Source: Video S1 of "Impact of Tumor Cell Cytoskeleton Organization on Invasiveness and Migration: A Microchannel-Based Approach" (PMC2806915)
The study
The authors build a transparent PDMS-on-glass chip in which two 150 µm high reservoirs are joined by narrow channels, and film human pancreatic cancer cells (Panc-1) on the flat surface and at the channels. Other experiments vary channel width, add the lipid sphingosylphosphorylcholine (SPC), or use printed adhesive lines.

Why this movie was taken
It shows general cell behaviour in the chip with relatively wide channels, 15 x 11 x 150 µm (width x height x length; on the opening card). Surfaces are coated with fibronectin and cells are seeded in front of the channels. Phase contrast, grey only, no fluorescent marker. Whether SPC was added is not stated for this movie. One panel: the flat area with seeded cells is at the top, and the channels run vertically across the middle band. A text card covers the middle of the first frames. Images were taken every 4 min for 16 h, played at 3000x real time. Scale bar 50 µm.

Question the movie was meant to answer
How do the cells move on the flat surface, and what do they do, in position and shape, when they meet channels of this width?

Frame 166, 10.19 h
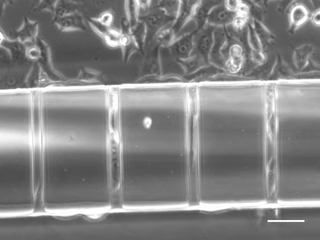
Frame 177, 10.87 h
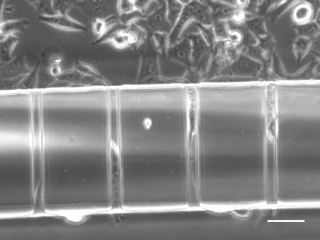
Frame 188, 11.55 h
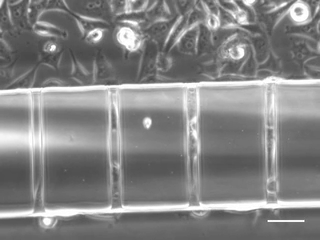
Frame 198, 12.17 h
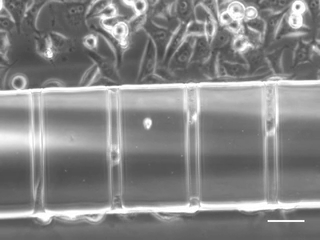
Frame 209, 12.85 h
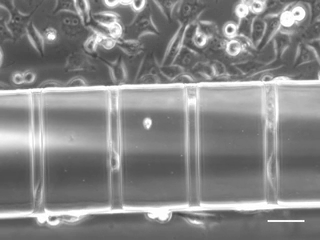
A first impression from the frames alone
Lead body leaves and the body behind shortens abruptly: possible tethered pair, or one long cell pinching in two. Seen: from about 11.06 h a small rounded body sits ahead of a dark granular column that tapers toward it. It enters the exit by about 11.74 h, and over the next minutes the column's front pulls back about 55 µm, at up to about 5 µm/min, well above the usual crawling of up to about 2 µm/min. No oncoming cell is visible. Established: stretched adherent cells recoil when front grip or a tether fails, and strongly elongated cells in confinement can sometimes break into fragments. Inference: the timing suggests that the two bodies were mechanically joined, by a junction, a cytokinetic bridge, or one cytoplasm. If they were one cell, the body that left could lack a nucleus. Two independent cells with a coincidental adhesion loss remain the simpler alternative.

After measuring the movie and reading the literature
A following cell slips back after its leader exits
Once in this movie, a small cancer cell crawled out of a microchannel and the separate cell behind it then fell back about 45 micrometres; a gap was already visible between them, and after most other exits the cell behind did not fall back, so a snapping link or one cell breaking in two is not needed, although the cause is untested.

The cause of this event cannot be decided from the movie: no membrane, junction or nuclear label, no cutting test, and images only every 4 min. What follows is one event.

The motion is real. A small body moves to the exit of channel 4 and leaves at frames 190-192. The front of the cell behind then falls back ~35 px (44-49 um) in 16 min, the first step at ~5 um/min. Drift, brightness and skipped frames do not explain it. Frames 1-20 are a title card, so the event is at ~11.4 h.

The idea of a tether or of one cell pinching in two is not supported. The leaving body has its own outline from about frame 163. The two touch in frames 182-189, but a gap appears in frame 190 and is ~13 px in frame 191, before the fall-back. Faint signal remains in part of that zone, probably the follower's tip, and a fibre below resolution cannot be excluded.

Was it shortening or a slide back? Front and rear edge both move ~15 px in the first step, which favours a slide. An internal marker also goes back, but its first match is poor (r 0.38-0.55), two larger templates jump the other way, and later positions depend on the template. I therefore do not claim a constant cell length.

The comparison that matters is the count. Of 11 exits with a cell behind, the upstream front fell back by >=8 px in 4 and not in 7; only this one exceeded 20 px. So exit alone does not produce fall-back. Against my reading, all 3 channel-4 exits from frame 171 on show some fall-back, and no unlinked case matches this size. Leaderless retractions occur in channels 2 and 3, in a lone S2 cell that then reverses, and slowly in S3. In channel 3 a visible strand vanished and the cell jumped forward, so links between neighbours do break in this system.

I favour two separate cells with front-grip loss or active retraction (~70%, undivided by these data); a junction or fibre breaking ~20%; one cell pinching ~3%.

The paper reports single cells turning around, but I found no event between cells in its text, Figs 1-4 or S1. The nearest paper opened, PMC4398973, describes lamellar retraction when colliding cells part, though not after contact with a cell's rear. What remains new is a single channel example of modest interest.

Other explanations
1. Junction or fine fibre breaking between the two cells: ~20%. For: contact for ~8 frames, close timing, largest fall-back in the movie follows the contact most clearly seen. In channel 3 a visible strand vanishes and the cell then jumps ~20 px forward (1 event), so links do break here. Against: no clear signal across the gap in frame 191 while the tip was still extended; no large leader jump.

2. One long cell pinching in two, or an anucleate fragment: ~3%. Against: separate outline from ~frame 163; rough size with bright edges ~3,000-3,500 um3 against ~3,600 um3 for a 19 um sphere (inference; halos may inflate it). Nuclei unlabelled, so not excluded.

3. Cytokinetic bridge: ~2%. No division seen in the channel in the frames inspected; no systematic search was made.

4. Flow or pressure change: ~4%. Channels 2 and 3 also move abruptly at frames 192-195, which is a coincidence in time, but towards the exit, opposite to channel 4; no flow was applied.

5. Drift, focus or missing frame: ~1%.

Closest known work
Nearest: PMC4398973 (opened, passages). Colliding hemocytes build lamellar tension and retract their lamellae on separation at 2-3 times the speed of free cells. Same: front withdrawal when contact ends. Differs: lamella-to-lamella contact, in vivo, seconds; that paper reports no repulsion when a hemocyte touches another's rear, which is the geometry here.

PMC5988567 (opened, passages): tension across the contact drives neural crest separation. Differs: head-on collisions, open surface.
PMC3773336 (opened, passages): 1D collisions on fibronectin lines, protrusion collapse and reversal. Differs: head-on, no channel.
PMC12410839 (opened, passages): A431 cells break off singly from strands in microchannels. Same leader departure; follower recoil not in the passages read.
PMC13117676 (opened, passages): single-cell trains, leader-follower coupling; no recoil in the passages read.

What is left as new: one example of a follower falling back ~45 um after a leader exits a channel, in Panc-1.

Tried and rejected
Exit always causes fall-back: rejected, 4 of 11. Fixed front-to-marker distance, claimed in my first draft: withdrawn, because the marker match is weak and template-dependent; 'whole-cell slide' now rests on the front and rear edge for the first two steps, with the marker as weak support. One cell pinching: not favoured. Drift, brightness, skipped frames: rejected. Common flow pulse: unlikely. The list of 24 one-frame front retractions >=8 px is not used as a rate: one step is listed for two bodies and thresholds merge cells. The automatic exit list double-counts fragments and bodies peeking in, so it was merged by eye to 11; that choice is mine and not blinded. S2 front threshold failed by saturation, so S2 is visual only.

